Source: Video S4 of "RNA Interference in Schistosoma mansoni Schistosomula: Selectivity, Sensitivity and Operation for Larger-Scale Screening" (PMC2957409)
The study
The authors work out conditions for RNA interference in schistosomula, the young stage of the parasitic flatworm Schistosoma mansoni, made by mechanically shearing the tails from cercariae (the infective larvae). Culture medium is one of the conditions they examine.

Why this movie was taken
It is one of seven recordings, one per defined culture medium, used to compare media before the RNAi experiments. Here 200-300 schistosomula (Puerto Rican isolate) were kept in a well of a 96-well plate in 200 µl Liebovitz's L-15 medium without NaHCO3, with 5% serum (FBS), penicillin and streptomycin, at 37°C and 5% CO2. No dsRNA is mentioned for this test. The recording was made on day 7. It is a single-panel, unstained time-lapse view on an inverted light microscope (10× objective); there is no fluorescent marker. The frame interval and total duration are not stated, and no clock or scale bar is visible in the frames supplied.

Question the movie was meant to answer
What are the translucency, shape and motility of schistosomula after seven days in this medium?

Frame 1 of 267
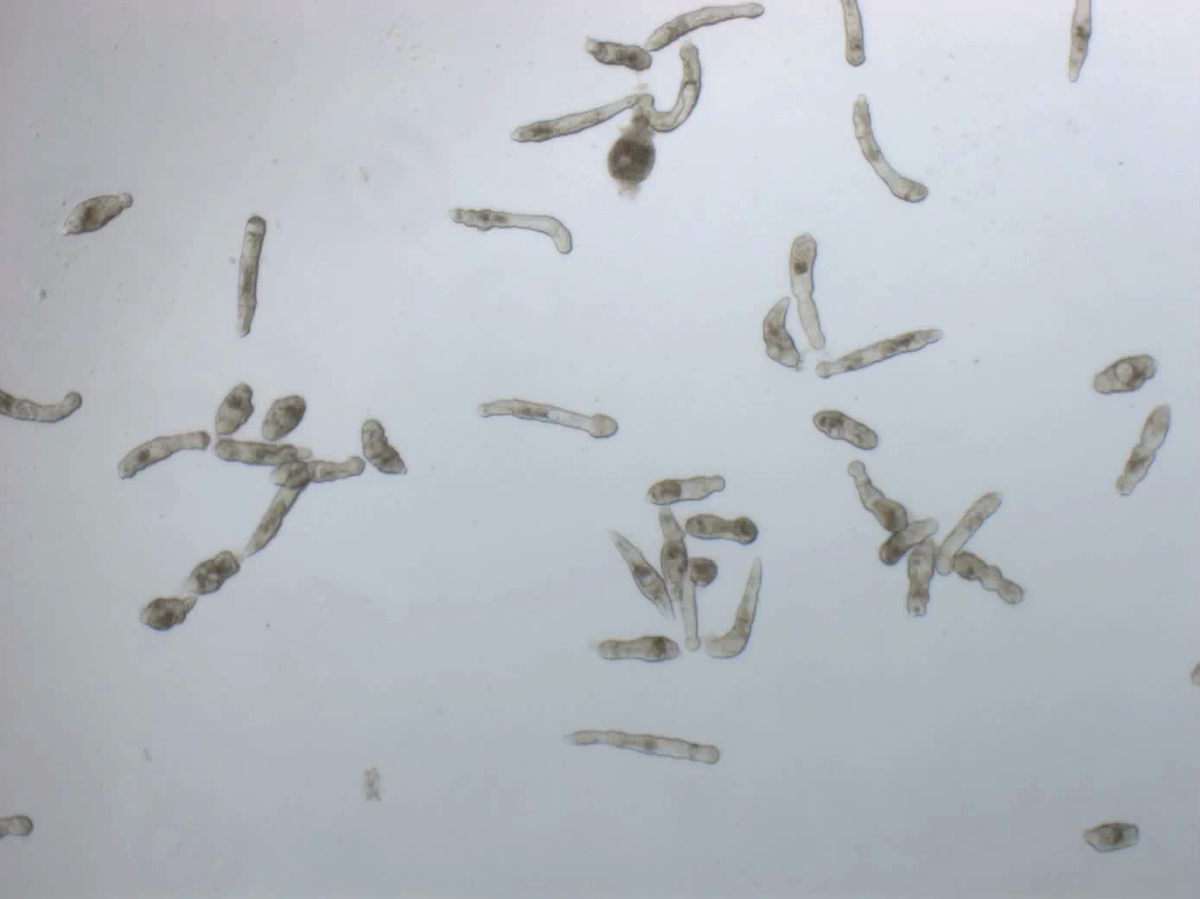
These are seven-day-old schistosomula, young blood flukes that have lost their tails and replaced the cercarial surface coat with a host-adapted tegument. Beneath this living syncytial skin, circular and longitudinal muscles work against the soft, fluid-rich body: circular contraction thins and lengthens the worm, longitudinal contraction shortens and widens it. In a host, such alternation, with grip from the suckers, helps the larva move through skin and narrow vessels. Here, L-15 with serum must sustain the tegument, muscle and nerves outside that host, and the recording asks whether the larvae remain clear, well shaped and motile.

Most larvae look intact. Many are long, smooth-edged and translucent, the slender form that cultured larvae reach by about one week as they pass from the skin stage to the lung stage (PMC6375649). Darker material is confined to patches inside, possibly early gut contents or remaining gland material. Others are short, stout and darker, and several have a bulbous end or waist suggesting regional muscle contraction. A stout posture could mean active contraction, lasting damage or slow development, since skin-stage larvae are stumpy; one image cannot separate these. The clearest candidate for a dying or dead larva is the opaque, rounded, granular body with ragged material at its ends, touching two slender neighbours. A few larvae die during mechanical tail removal itself (PMC6375649), so it need not be a casualty of the medium. Motility, the strongest sign of viability here, has to be judged from later frames.

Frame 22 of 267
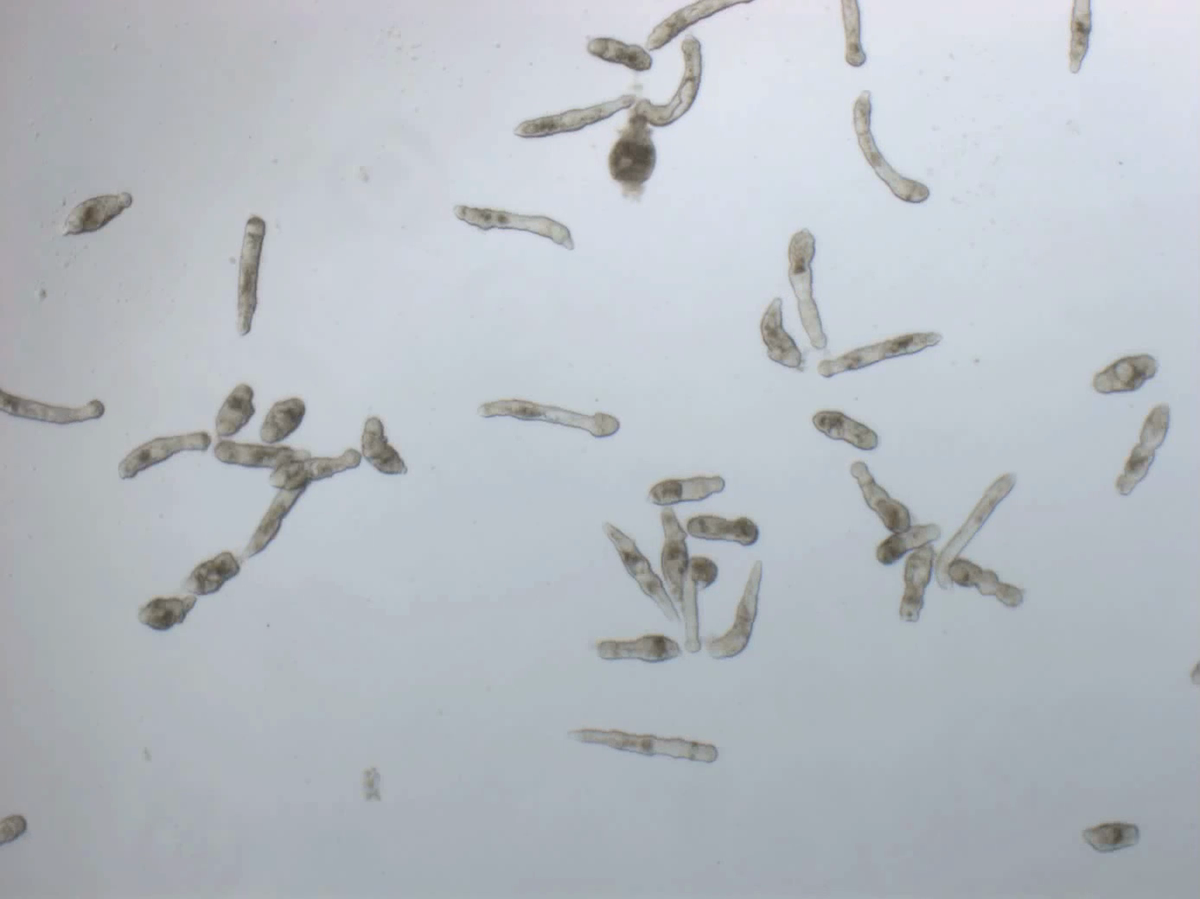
Several larvae are actively changing shape, so their neuromuscular system still works after seven days in this medium. In the right-hand cluster, one larva progressively lengthens and thins, its free tip reaching away from its neighbours. This fits circular muscle squeezing a body of nearly constant volume while longitudinal muscle relaxes. The larva crossing the left edge also pushes its rounded end further into view, although sliding could contribute. Above the centre, another larva opens its hooked end into a gentler curve, probably by shifting longitudinal muscle tension from one side to the other.

Activity is uneven. Many of the short, dark larvae barely change, and most larvae stay where they were, so this is mainly stretching and bending in place rather than crawling. Weak grip on the smooth well floor may be one reason. The opaque, granular larva keeps its shape, which fits the earlier suspicion that it is dead or dying, but stillness over this brief stretch does not prove death in it or the others.

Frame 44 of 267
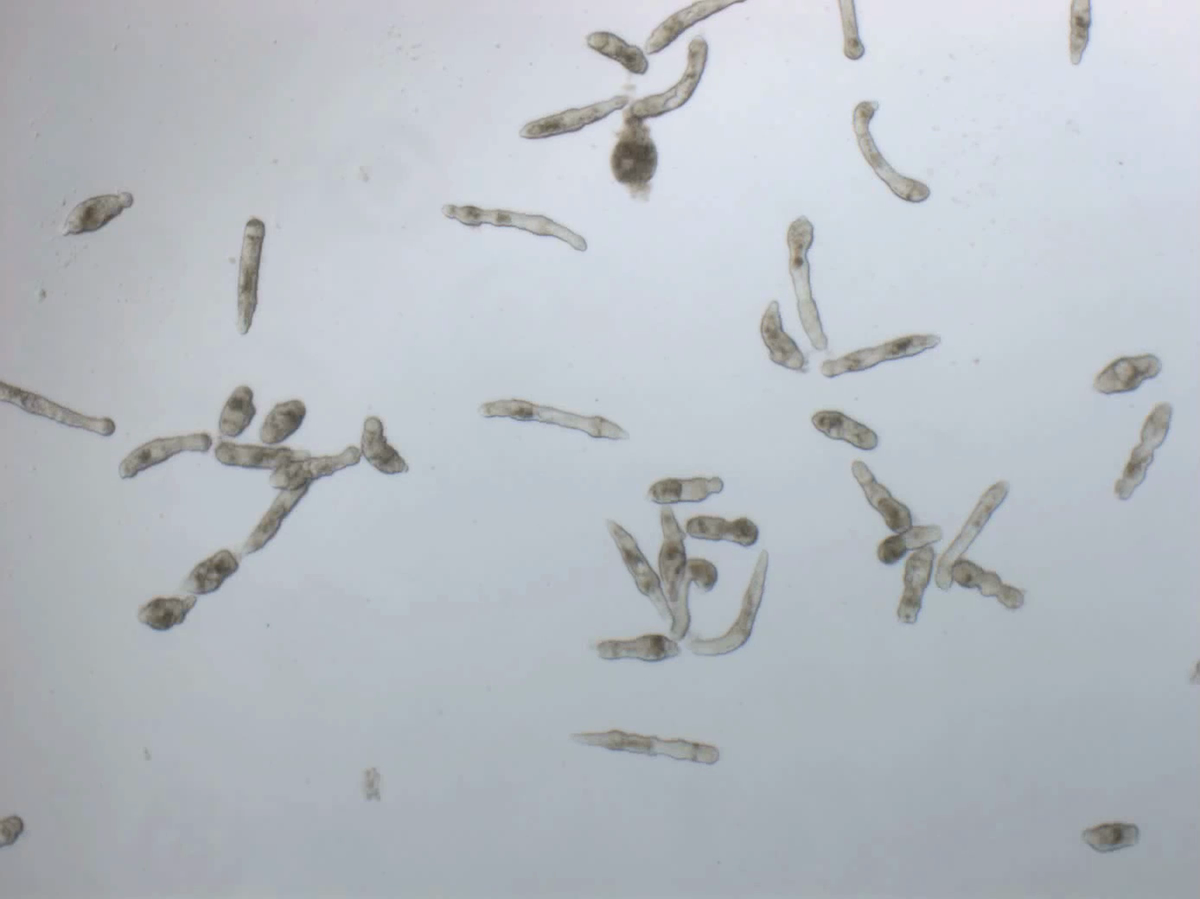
The larvae are using local muscle control, reshaping one part of the body while the rest holds still. In the slender larva at mid-field, the bulbous end first narrows, then pushes out a pointed tip, leaving a small swelling behind it. Circular muscle at that end probably squeezes fluid and soft tissue forward. If this is the head end, it is the kind of probing used to find a path through tissue, but the suckers are not clear enough to tell.

The larva above it lengthens and straightens its bent end, the left-edge larva keeps extending, and one in the central cluster stretches into a thin arc. Meanwhile, the larva that had lengthened in the right-hand cluster shortens and thickens slightly. That reversal supports active muscle cycling over passive drift. Most short, dark larvae still barely change, and the opaque one shows no movement of its own.

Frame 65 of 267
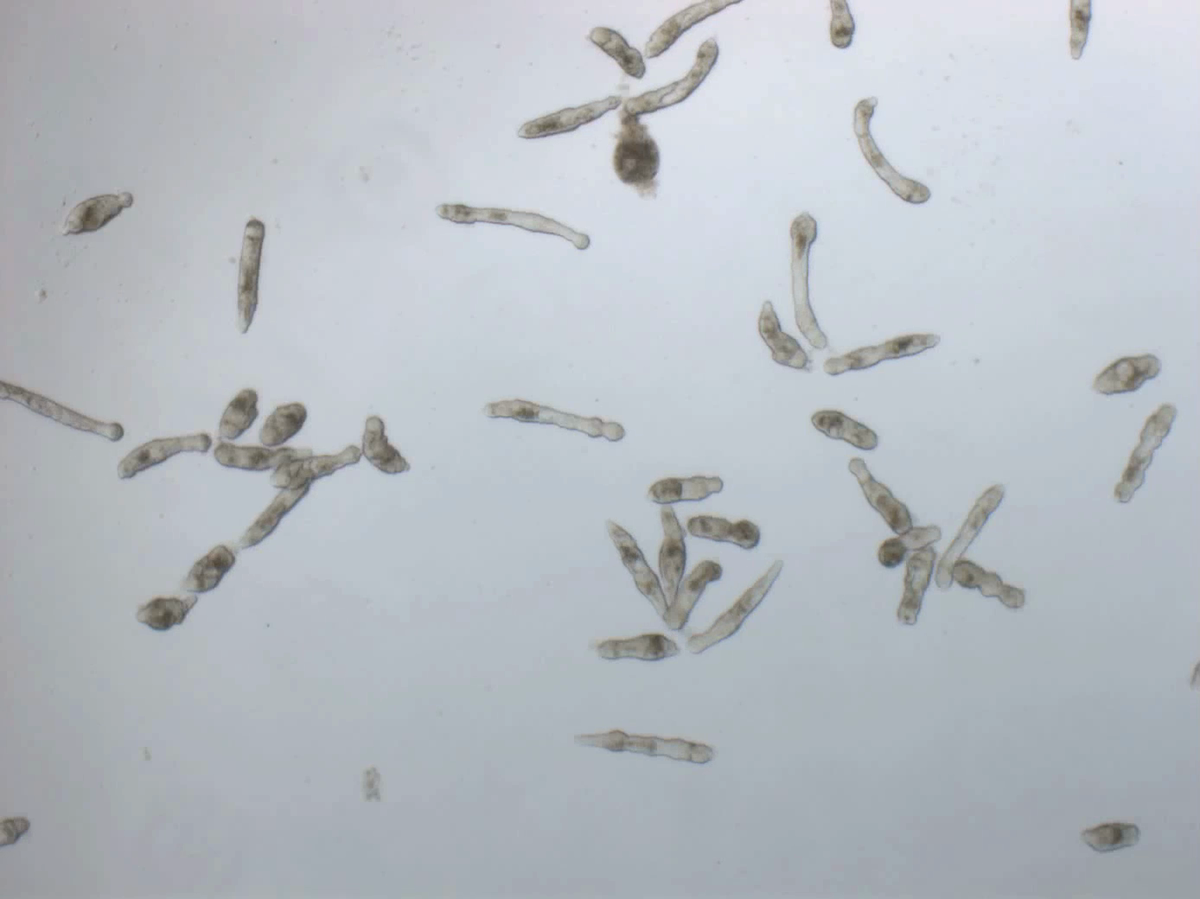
Two larvae in the central cluster release strong bends, which fits longitudinal muscle relaxing along the inner side of each curve while the opposite side takes up tension. The thin arc straightens first and ends as a slightly shorter, thicker spindle. Its neighbour follows in two steps. It first shortens and kinks its clear end, drawing its dark, folded end down toward the cluster's meeting point. Late in the interval it then unfolds quickly, swinging the dark end outward and lengthening into a stout rod. The clear end stays near the meeting point throughout, gripping or simply held by neighbours. Shortening before unfolding suggests ordered contraction of different muscle regions, not passive recoil alone.

The slender mid-field larva quickly pulls in its pointed tip and then holds it as a rounded knob behind a narrow waist. This reversal strengthens the case for active, local probing, with longitudinal muscle probably retracting what circular squeezing had pushed out. A larva at the top edge withdraws its tip and thickens, while the left-edge larva extends a little further. Different larvae are therefore in different phases, as expected if each worm's own nervous system sets its movements. The opaque larva and many short, dark ones still show no clear movement.

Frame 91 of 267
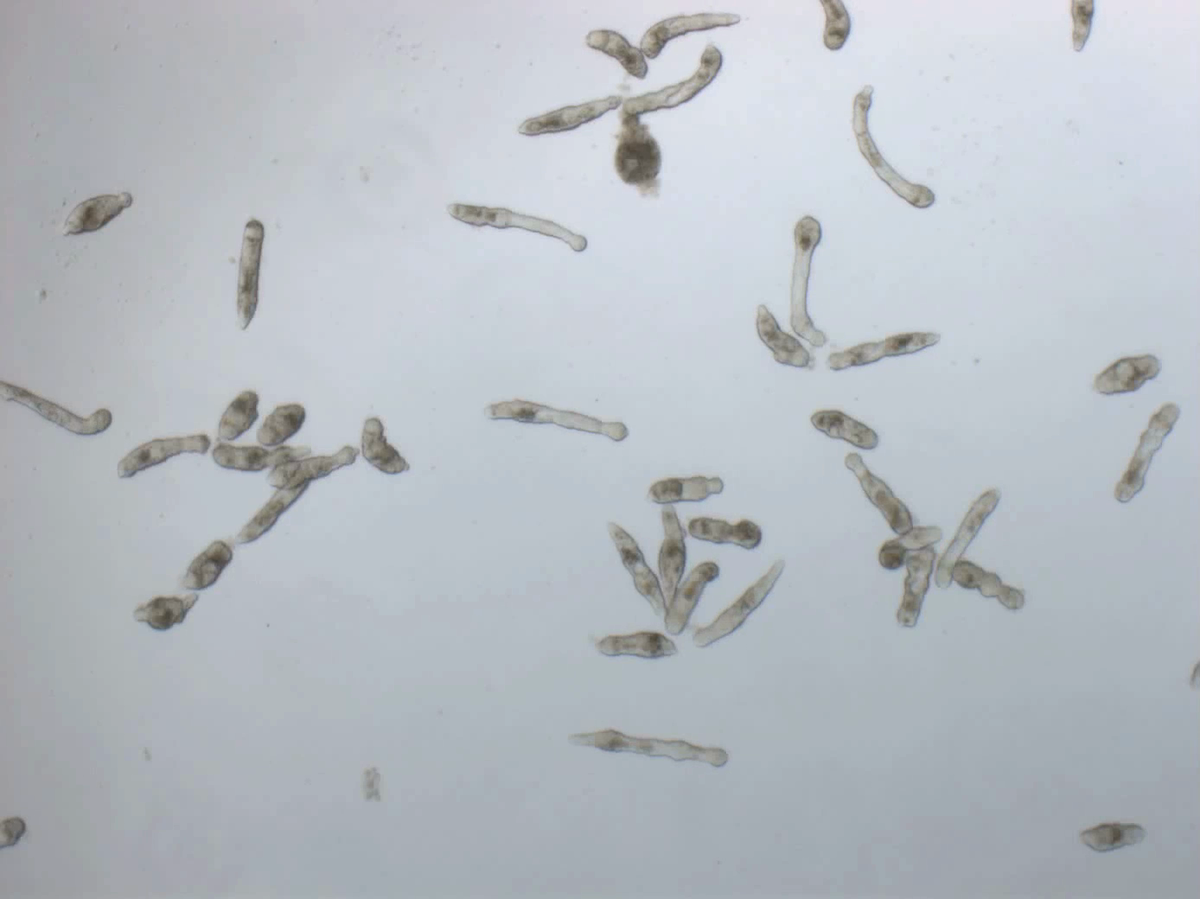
The larvae keep switching between extension and contraction, each on its own schedule, so their muscle control remains active and reversible. The left-edge larva, which had been extending steadily, holds its length for most of this interval, then pulls back and hooks its knobbed end sideways. That makes passive sliding a weaker explanation for its earlier advance; longitudinal muscle is probably shortening the body, more strongly on the inner side of the bend.

The lowest isolated larva does the opposite. Having slowly shortened until now, it lengthens by almost a fifth within the first half of the interval, mainly by pushing a pale, tapered tip out of its blunt end. The tip then rounds into a small knob, and the worm stays long. The dark swelling near its other end persists, so the extension is probably driven by circular muscle close to the extending end, with longitudinal muscle there yielding. A curved larva at upper right also pushes out its narrow end, and the former arc in the central cluster thickens further. The larva at the top of the upper cluster shortens, drawing its far tip back into view.

The mid-field larva keeps its knob, but the swelling behind it smooths out, so even a seemingly held posture involves changing muscle tone. Most short, dark larvae change little, although the one near the lower right begins to push out one end late in the interval. The opaque larva still makes no movement of its own.

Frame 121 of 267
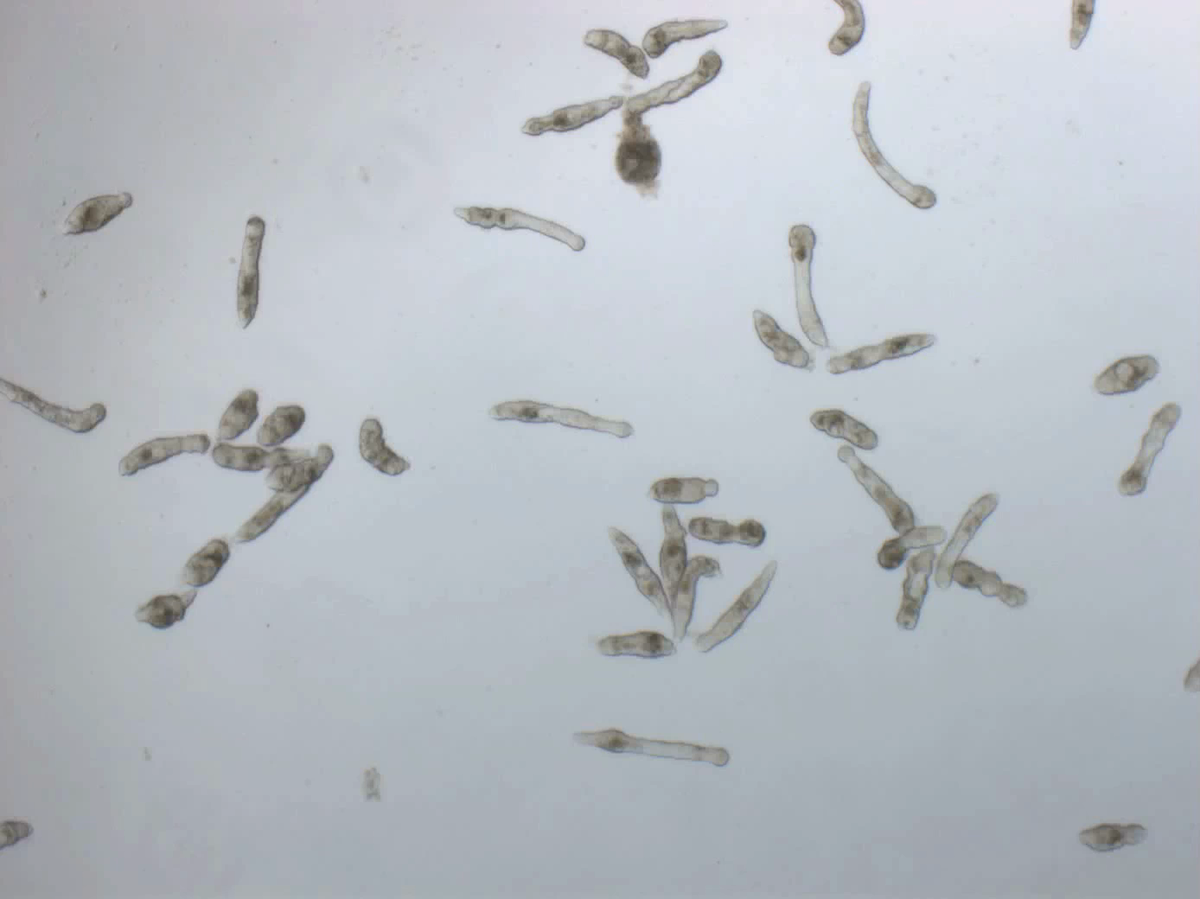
The larvae keep redistributing tension along their bodies, so regional muscle control persists. The larva above centre shortens gradually and draws its darker end into a pale, narrow tip, while the waist just behind that region deepens. One dark patch now lies immediately behind the waist and another in front of it, so the tightening body wall is probably dividing the internal material between two compartments. Its clear end meanwhile keeps its gentle curve and knob. The lowest larva stays long, with its dark swelling and terminal knob unchanged, but the wavy stretch between them smooths into an even cylinder, suggesting circular muscle tone has become more uniform there.

In the central cluster, the larva that had unfolded turns its dark end sideways again, so its bending is repeatable. In the left cluster, one larva holds an outstretched tip for most of the interval, then rapidly pulls it in, probably by longitudinal contraction. A larva at the top edge swings its dark end sideways into a strong bend.

A short, dark larva beside the left cluster also rounds its angular outline into a bean shape, and the stout lower-right larva lengthens slightly, then holds. A stout, dark body therefore does not by itself mean lost motility. The opaque larva remains still.

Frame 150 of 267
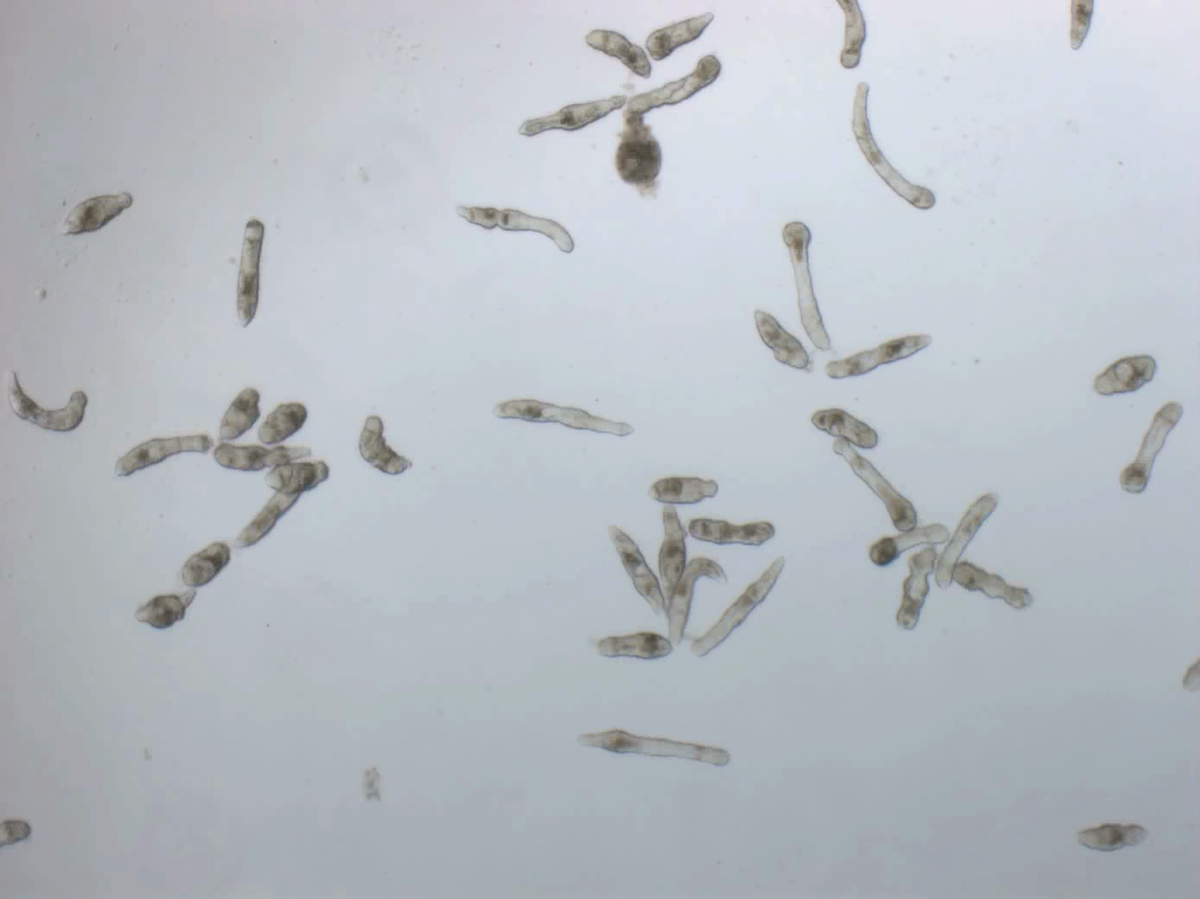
The larvae still drive reversible shape changes, now including coordinated bending of a whole body. The left-edge larva shortens and draws its formerly hidden, tapered end into view during the first half of the interval, then holds a U-shaped curl. Longitudinal muscle is probably contracting most strongly along the inner side. Both ends move inward, the knobbed end by roughly a body width, so the worm seems to shorten toward its middle and shows no clear sign of an anchored end.

The larva above centre keeps its opened posture at first, then fairly quickly bends its clear end again; the waist persists, so the two regions can be controlled separately. In the central cluster, the spindle that had thickened lengthens again, while its bent neighbour draws its blunt, folded end out to a narrower tip. In the right-hand cluster, a larva that has been lengthening slowly brings its clear knob up against a stout larva beside the cluster and stays there, so probing can carry one worm into contact with another.

A stout, dark larva just above the central cluster narrows its terminal knob into a longer end and becomes more even, keeping only a shallow waist, further evidence that darkness and stoutness need not mean paralysis. The opaque larva remains still, and several other short larvae barely change.

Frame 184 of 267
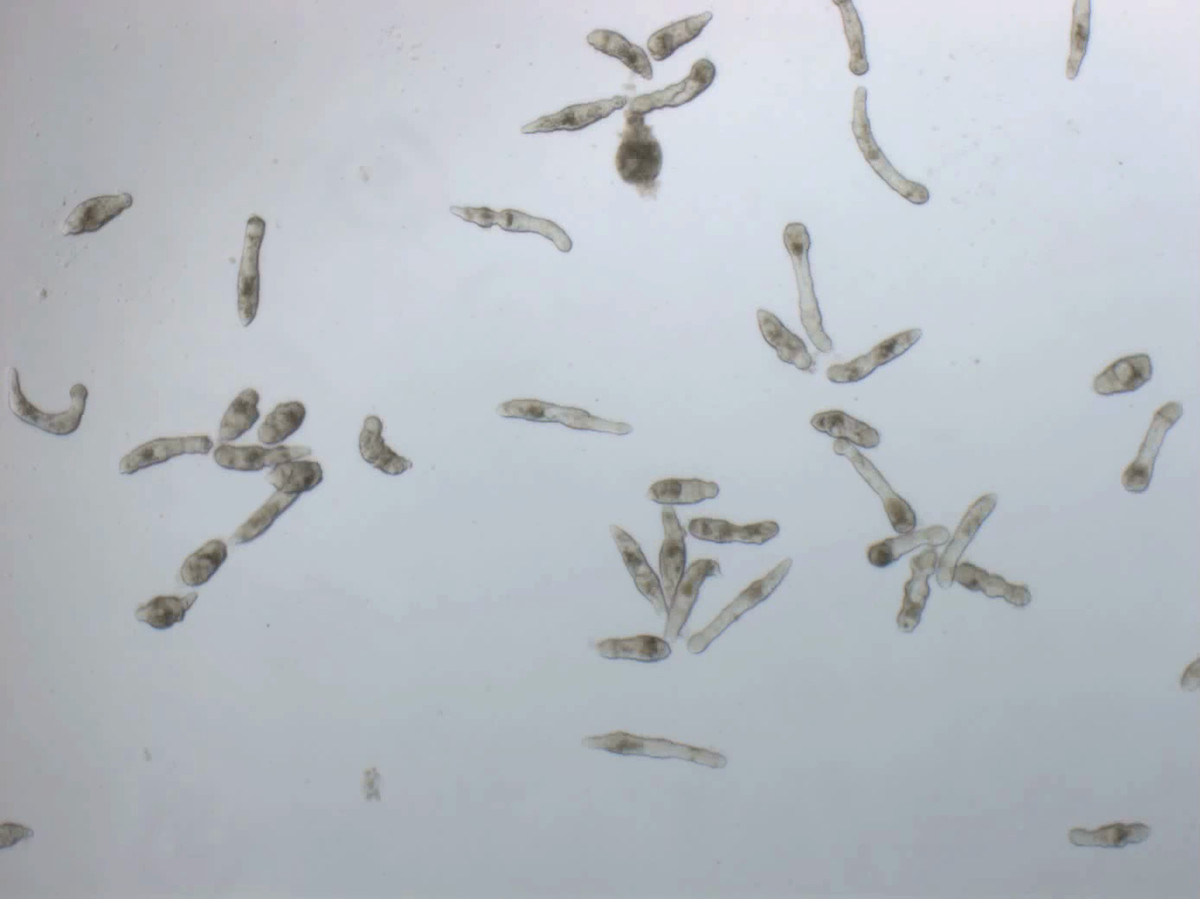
The larvae make smaller movements in this interval, mostly reshaping their ends, but muscle activity is still spread across the well. The bent larva in the central cluster progressively pulls back the narrow tip it had drawn out, leaving a blunt, dark, folded end with only a thin wisp projecting. This largely reverses its last movement and is probably local longitudinal contraction.

Other larvae do the opposite. The larva above centre tapers its already narrow end further into a fine point while its waist deepens and its bent clear end persists, and a larva in the upper cluster also sharpens its tip. The one at the top right edge extends further into view midway through, then holds, though sliding could contribute.

The stout larva near the lower right resumes the lengthening it had begun earlier, growing by about a quarter and becoming thinner, so circular muscle can still elongate even a compact worm. The left-edge larva largely holds its U-shaped curl, suggesting sustained muscle tone. The opaque larva remains still.

